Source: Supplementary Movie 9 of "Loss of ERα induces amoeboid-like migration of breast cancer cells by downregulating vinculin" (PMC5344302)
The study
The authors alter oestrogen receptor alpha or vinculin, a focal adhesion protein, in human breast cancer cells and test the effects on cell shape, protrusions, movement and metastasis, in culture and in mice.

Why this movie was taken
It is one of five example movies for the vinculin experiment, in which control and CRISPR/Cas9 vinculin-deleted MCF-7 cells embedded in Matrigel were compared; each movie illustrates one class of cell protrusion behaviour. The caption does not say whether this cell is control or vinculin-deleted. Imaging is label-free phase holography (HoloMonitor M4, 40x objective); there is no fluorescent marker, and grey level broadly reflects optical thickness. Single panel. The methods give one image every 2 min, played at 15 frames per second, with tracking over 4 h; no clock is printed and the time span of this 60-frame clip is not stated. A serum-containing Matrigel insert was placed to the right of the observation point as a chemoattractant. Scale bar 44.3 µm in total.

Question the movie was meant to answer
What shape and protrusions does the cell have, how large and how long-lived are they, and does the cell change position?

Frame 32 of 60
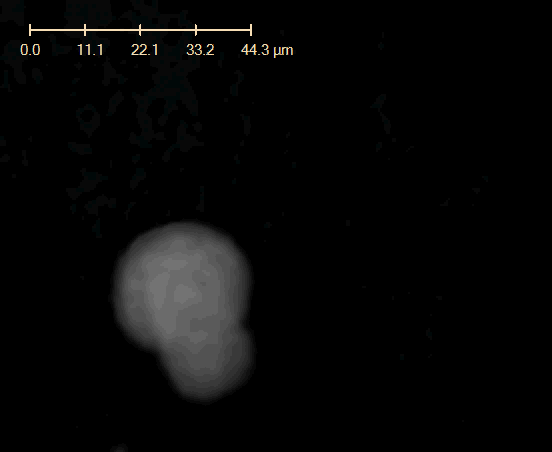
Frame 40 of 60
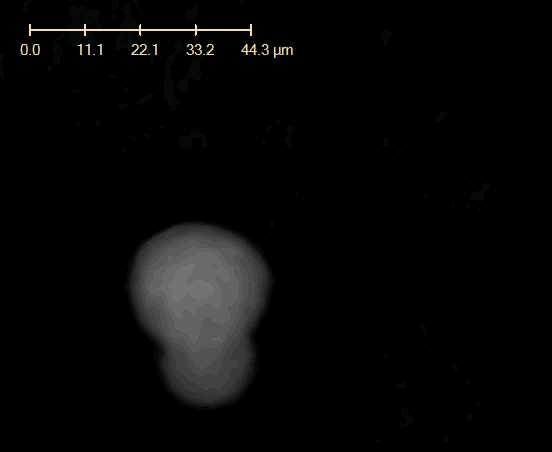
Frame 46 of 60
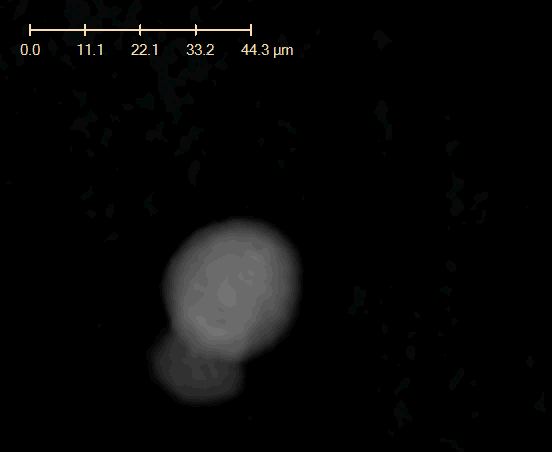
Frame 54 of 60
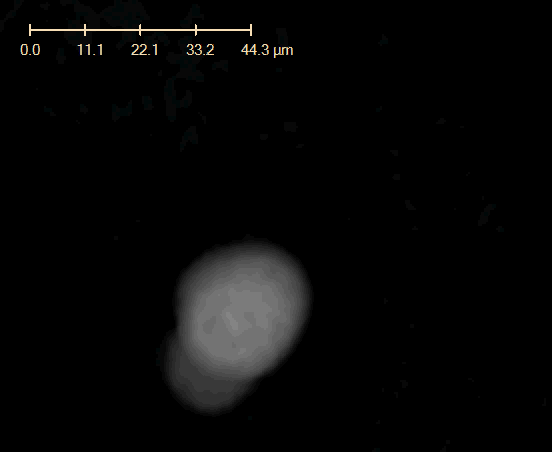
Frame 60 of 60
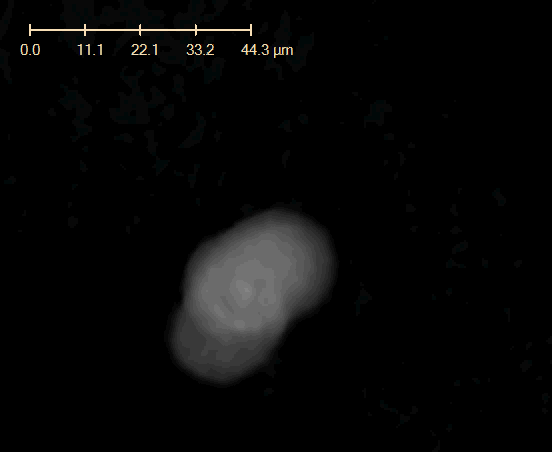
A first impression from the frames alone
The smaller lobe thins in steps and stays thin although its width recovers. Seen: the smaller lobe is a thick dome early on. It dims from about frame 28 and again between frames 42 and 46, becoming a flatter, dimmer plateau with a sharp step at the larger lobe. Its width recovers at frames 40, 46 and 54 without its thickness returning. The earlier notes found the pair's summed optical thickness nearly level. Established: holographic grey level reports height times refractive-index difference, so dimming can mean less height or more dilute contents. Inference: one cell may be moving organelle-rich cytoplasm out of a long-lived bleb while keeping the emptied bleb inflated. Alternatively, a second body slides under the larger one and flattens. Persistent thinning with recovering width fits neither simple bleb retraction nor simple overlap.

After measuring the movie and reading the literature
Side lobe of a cancer cell flattens, persists
In one of the two movies labelled "stable bleb", the smaller lobe of a breast cancer cell or cell pair becomes about 30% optically thinner and flat-topped, then only partly recovers, while the larger lobe becomes optically bulkier.

The cause cannot be decided from this movie. There is no label, 3D stack or raw phase map, so whether the two lobes share one cytoplasm is untested.

What is seen is one event in one object. The smaller lobe is steady over frames 8-27, then thins by about 30% at a fixed depth inside its own edge by frames 45-50. Two measurements agree, one of which does not depend on where the lobes are divided. The dome becomes a plateau and the boundary with the larger lobe steepens. The fall comes in two slow episodes, frames 27-37 and 41-46, not sharp steps.

The claim that it stays thin while width recovers must be narrowed. Width recovers only partly (20 to 15-17 to 18.4 µm), thickness partly rebounds, and the two correlate at 0.86. At equal width the late lobe is clearly thinner than at frames 31-32, but only slightly thinner than at frames 40-41. Individual values at frames 53 and 59-60 are higher, where the division is unreliable.

The larger lobe gains about 80% of what the smaller loses, and the total drifts by under 4%; part of that exchange is the dividing line moving. A uniform background change would not do this, although background did drop near frames 31-35 and a local contribution is possible. Phase-unwrapping faults in another movie look different.

A rigid round body sliding beneath its neighbour would leave the exposed profile unchanged, and here it falls. The simulation's bright-overlap prediction is not used, because it also fails for the early frames. Two readings remain close: one cell shifting bulk between lobes (about 45%), or a second cell deforming or turning beneath the first (about 37%). The turning axis and the brightening of the larger lobe's facing side keep the second alive. Flattening alone could explain the dimming, so diluted or organelle-poor contents are not shown.

It did not repeat. Of two stable-bleb movies, only this one shows sustained thinning; four other movies have no lobe to test.

The paper labels the movie "stable-bleb" and plots no lobe thickness in Figs 3 or 7 or in the text read. The nearest paper opened already shows low-density blebs and mass shifts in 3D cancer cells by phase imaging; another describes organelle-poor leader blebs. What is left is a single example of a persistent lobe thinning without withdrawal, found in no paper in a limited search. It suggests that "invariant" is too strong for thickness in this object, and no more.

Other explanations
1. Two touching or sister cells, the smaller reshaped, turned or partly tucked beneath the larger (about 37%). For: round larger-lobe contour over a thin one, near-level sum, brighter facing side, turning axis. Against only the rigid, round version: simulated overlap leaves the exposed profile unchanged to 5 µm depth, while here it falls about 30%. Limits of that test: the additive model also predicts a peak near 156 for the early frames, where the real peak is about 115-123, so its peak test does not describe this object even early and I do not rely on it; the union model passes the peak test. Fitted separation shows no steady approach (13.2, range 11-16 µm). A deforming second cell or a rotating non-spherical lobe is not excluded and was not simulated.
2. Background or display artefact (about 10%). Background drops near frames 31-35 and a faint speck near the lower edge fades; a local offset of about 8-16 levels cannot be seen because negatives are clipped to black. Against: total falls only 3.6%, the larger lobe brightens, and a smooth ramp would not turn a dome into a plateau.
3. Phase-unwrapping error (about 4%). Seen elsewhere (straight black cut, Movie 5 frame 14). Here the boundary is round, forms gradually and has a continuous outer rim.
4. Simple bleb retraction (about 4%). Width and thickness fall together (r=0.86), which fits, but the lobe re-widens and never disappears.

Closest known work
Nearest: PMC6089916 (opened), phase imaging of HT1080 cells in 3D collagen: blebs have 2.8x lower mass density than the body, mass influx is mapped, and a bleb through a pore becomes a pseudopodium before the body follows. Same: label-free mass shifts and low-density blebs in 3D amoeboid cancer cells. Left as new: only that one large persistent lobe thins and partly refills without being withdrawn, in one MCF-7 object.
PMC6391022 (opened): zebrafish germ cells keep constant volume while cytoplasm flows into blebs. Same conservation logic; opposite direction, much faster.
PMC4522647 (opened): leader blebs largely exclude nucleus and membranous organelles. Similar organelle-poor lobe; flat confinement, fluorescence, no progressive thinning in passages read.
PMC4328143 (opened): defines the invariant stable-bleb shape; no thinning in passages read.
PMC7477226 (opened): HoloMonitor imaging in Matrigel; method only.
PMC7817837 (abstract only): cytoplasmic fluidity in expanding versus retracting blebs.

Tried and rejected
Uniform background offset (near-level total, brightening larger lobe). Rigid round-body sliding (exposed-profile test only). Phase-wrap error. Splices: one view shift at frames 7-8, before the event; no repeated frames. Two-ellipsoid fit used only descriptively: residual 6-9 grey, late small-lobe shape poorly constrained. Lobe sums at frames 53 and 59-60 and the frame-60 axis (mis-tracked) not relied on. My earlier use of the simulated overlap peak (156-180) as evidence is withdrawn, because the same model overpredicts the early frames.

